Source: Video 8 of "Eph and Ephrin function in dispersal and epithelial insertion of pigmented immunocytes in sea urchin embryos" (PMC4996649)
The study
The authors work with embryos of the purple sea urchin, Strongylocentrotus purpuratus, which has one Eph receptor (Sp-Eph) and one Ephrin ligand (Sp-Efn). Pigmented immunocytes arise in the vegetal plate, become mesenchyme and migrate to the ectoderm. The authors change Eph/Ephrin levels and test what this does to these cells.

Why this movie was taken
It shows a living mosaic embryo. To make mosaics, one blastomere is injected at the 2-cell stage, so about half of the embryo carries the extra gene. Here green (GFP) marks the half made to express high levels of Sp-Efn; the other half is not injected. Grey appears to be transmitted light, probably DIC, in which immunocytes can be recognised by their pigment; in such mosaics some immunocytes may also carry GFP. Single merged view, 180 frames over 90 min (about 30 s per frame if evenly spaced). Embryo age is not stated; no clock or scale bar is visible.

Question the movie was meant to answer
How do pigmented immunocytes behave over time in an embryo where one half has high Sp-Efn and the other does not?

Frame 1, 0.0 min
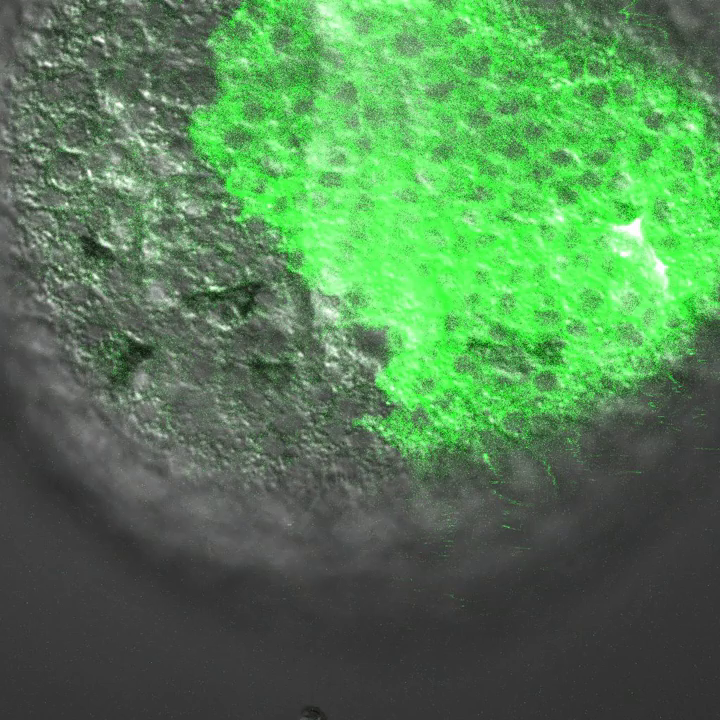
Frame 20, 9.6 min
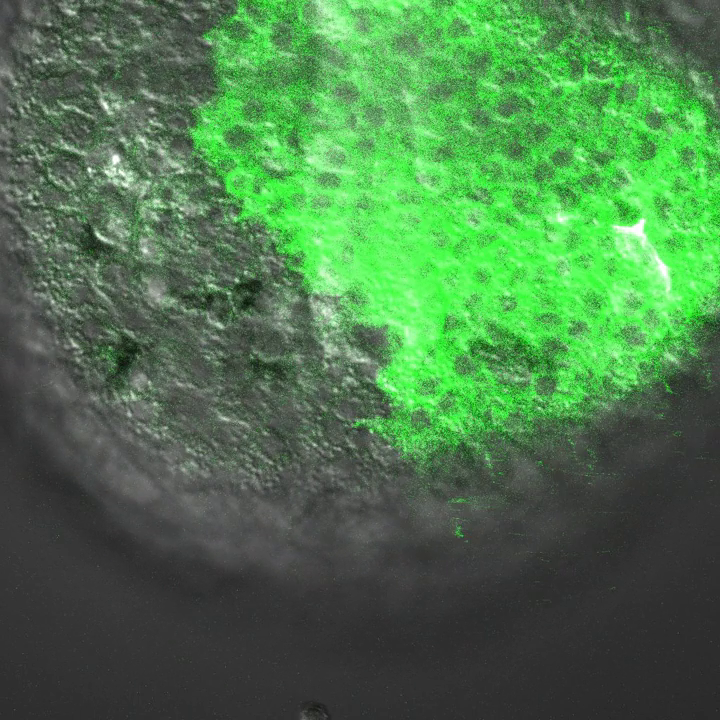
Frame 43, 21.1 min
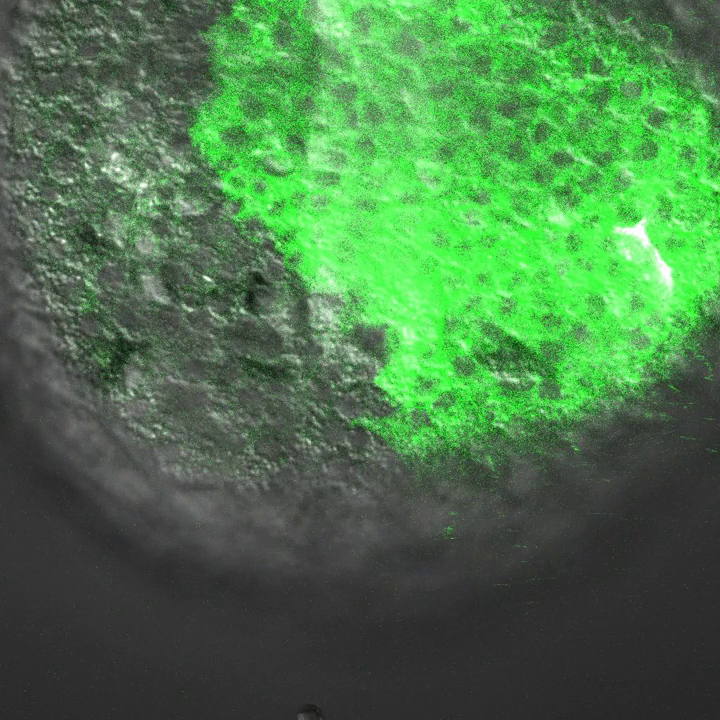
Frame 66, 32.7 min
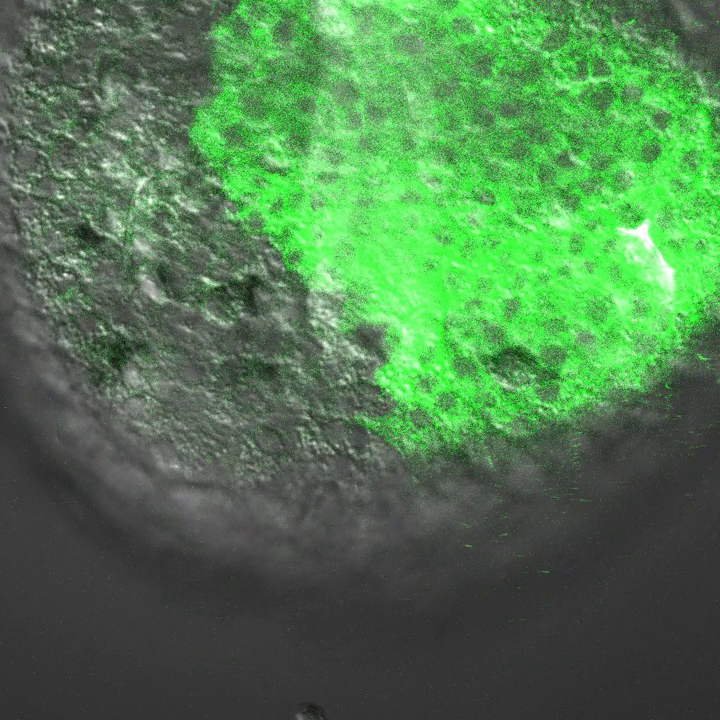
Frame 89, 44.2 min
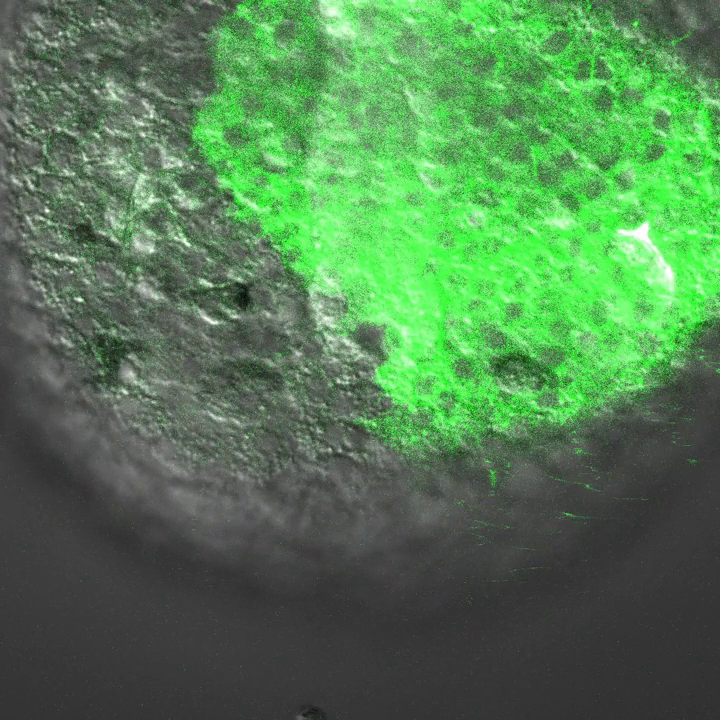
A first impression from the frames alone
A curved, faintly GFP-tinted fibre or arch persists in the uninjected half and becomes a loop around a pale round body. The notes do not mention this structure. The frames show a faint line from the start, clear at about 10 min. It becomes a bright curved strand by about 23-46 min, and by about 76-90 min it bends into an arch around a pale rounded body. Early frames also hint at a faint line from its upper end toward the clone. If the tint is real GFP, a labelled mesenchyme cell or a long basal process from the clone reaches ectoderm described as normal-ligand, and could carry Sp-Efn beyond the visible border (inference). An unlabelled process, or a deeper gut or skeletal edge seen by DIC with channel noise on top, would also fit.

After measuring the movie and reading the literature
A faint green patch beside the labelled half
In one sea urchin embryo with one half labelled green, a weak but measurable green patch and a curved strand lie in the unlabelled half; they may be the skeleton-forming cells of that side, but this is untested, and the supposed growing arch surrounds a dark spot that was there from the start.

The movie shows one sea urchin embryo in which one half carries GFP and extra Sp-Efn. The first reader saw a curved, green-tinted fibre in the uninjected half that becomes a loop, and asked whether labelled material reaches ectoderm counted as normal. The decisive tests, a z-stack, a separate GFP channel and cell markers, cannot be run on this merged single-view film.

A green patch is there. After the grey image is subtracted it averages 35 units early, against 20 in tissue at the same distance from the clone; in three of three periods the five brightest of 454 boxes overlap it. Grey hardly predicts green (r 0.06-0.14), so DIC edges are not leaking into green. A green line stands 7-15 units above its flanks in 12 of 12 windows, but there the grey is darker than beside it, so that line is not simply the bright fibre.

The loop story is weaker. Green in uninjected tissue is a honeycomb of cells with dark nuclei. The 'pale round body' coincides with such a hole, found in 12 of 12 windows with no growth in rim contrast; yet its rim is stronger than nearly all other holes in 9 of 12, so something extra may lie on it. The arch did become clearer in DIC, while the tissue drifted. My radius comparison was capped and is withdrawn. A bridge to the clone is neither shown nor excluded: the green path beats most, not all, controls.

What is the patch? Skeleton-forming cells gather in two ventrolateral clusters, fuse, and each cluster builds a spicule. A bright spicule sits on the clone side; the strand lies across the gut, about 50 pixels from the mirror position. I infer, at about even odds, that this is the opposite cluster, weakly labelled. Against this, the strand is dim and drifts with the ectoderm, so depth is unproven. A labelled immunocyte remains possible, and so does autofluorescence, since patch and background fade alike. A long cytoneme is unlikely: those in the paper reach 15 µm, although this movie has no scale.

The paper already shows labelled immunocytes in uninjected halves, and Figure 5A holds an undiscussed granular GFP patch without Sp1. The passages read do not describe this strand. None of five other movies opened is a mosaic, so repetition is untested.

The result is modest: in this embryo, green signal does not stop at the clone border. Whether it is GFP, which cell carries it, and whether Sp-Efn is present are all untested.

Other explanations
(1) GFP-positive, little-pigmented immunocyte or blastocoelar cell, 20%. For: Figure 5A-C and J-L show GFP-positive immunocytes in uninjected halves; the small upper immunocyte's process reaches near the strand's base. Against: no pigment body at the green maximum; the patch is wide (about 75 px).
(2) Autofluorescence or thicker ectoderm, with an unlabelled DIC strand, 22%. For: uninjected ectoderm has a similar nucleus-excluded signal (18-21) and fades by the same fraction. Against: the patch is 1.65-1.85 times as bright. Not excluded.
(3) Long basal process from the clone, 6%. For: the path to the clone beats most controls. Against: it is not exceptional; the paper's cytonemes are at most 15 µm, though this movie has no scale bar; the patch persists for all 90 min.
(4) Pure merge or noise artefact, 2%.

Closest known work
Nearest: PMC4996649 (source, opened): GFP-positive immunocytes in uninjected halves of the same kind of mosaic, and Sp-Efn cytonemes; what is left is one undescribed, unidentified patch and strand.
PMC13200730 (opened, passages): PMC syncytium, ventrolateral clusters with triradiate spicules, limited mobility of proteins (citing Khor et al. 2023, not found); no Efn mosaic.
PMC8903837 (opened, passages): filopodial fusion into a syncytial cable in which biomineral is laid down; no half-injected Efn embryo in the passages read.
PMC9521734 (opened, passages): live-imaging review; the passages read hold no matching case.
PMC12315553, PMC10994658, PMC7932551: search abstracts only.

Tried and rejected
Rejected: channel noise or bleed-through as the source of the patch; growth of the green loop (rim and hole in 12 of 12 windows). Tested without support: a green link to the clone; independent movement of the strand. Withdrawn: the claim that the hole has the same 15-px radius as others, because the radius search was capped at 15 px. Repeat in other movies: none opened is a mosaic. First script failed on an import.

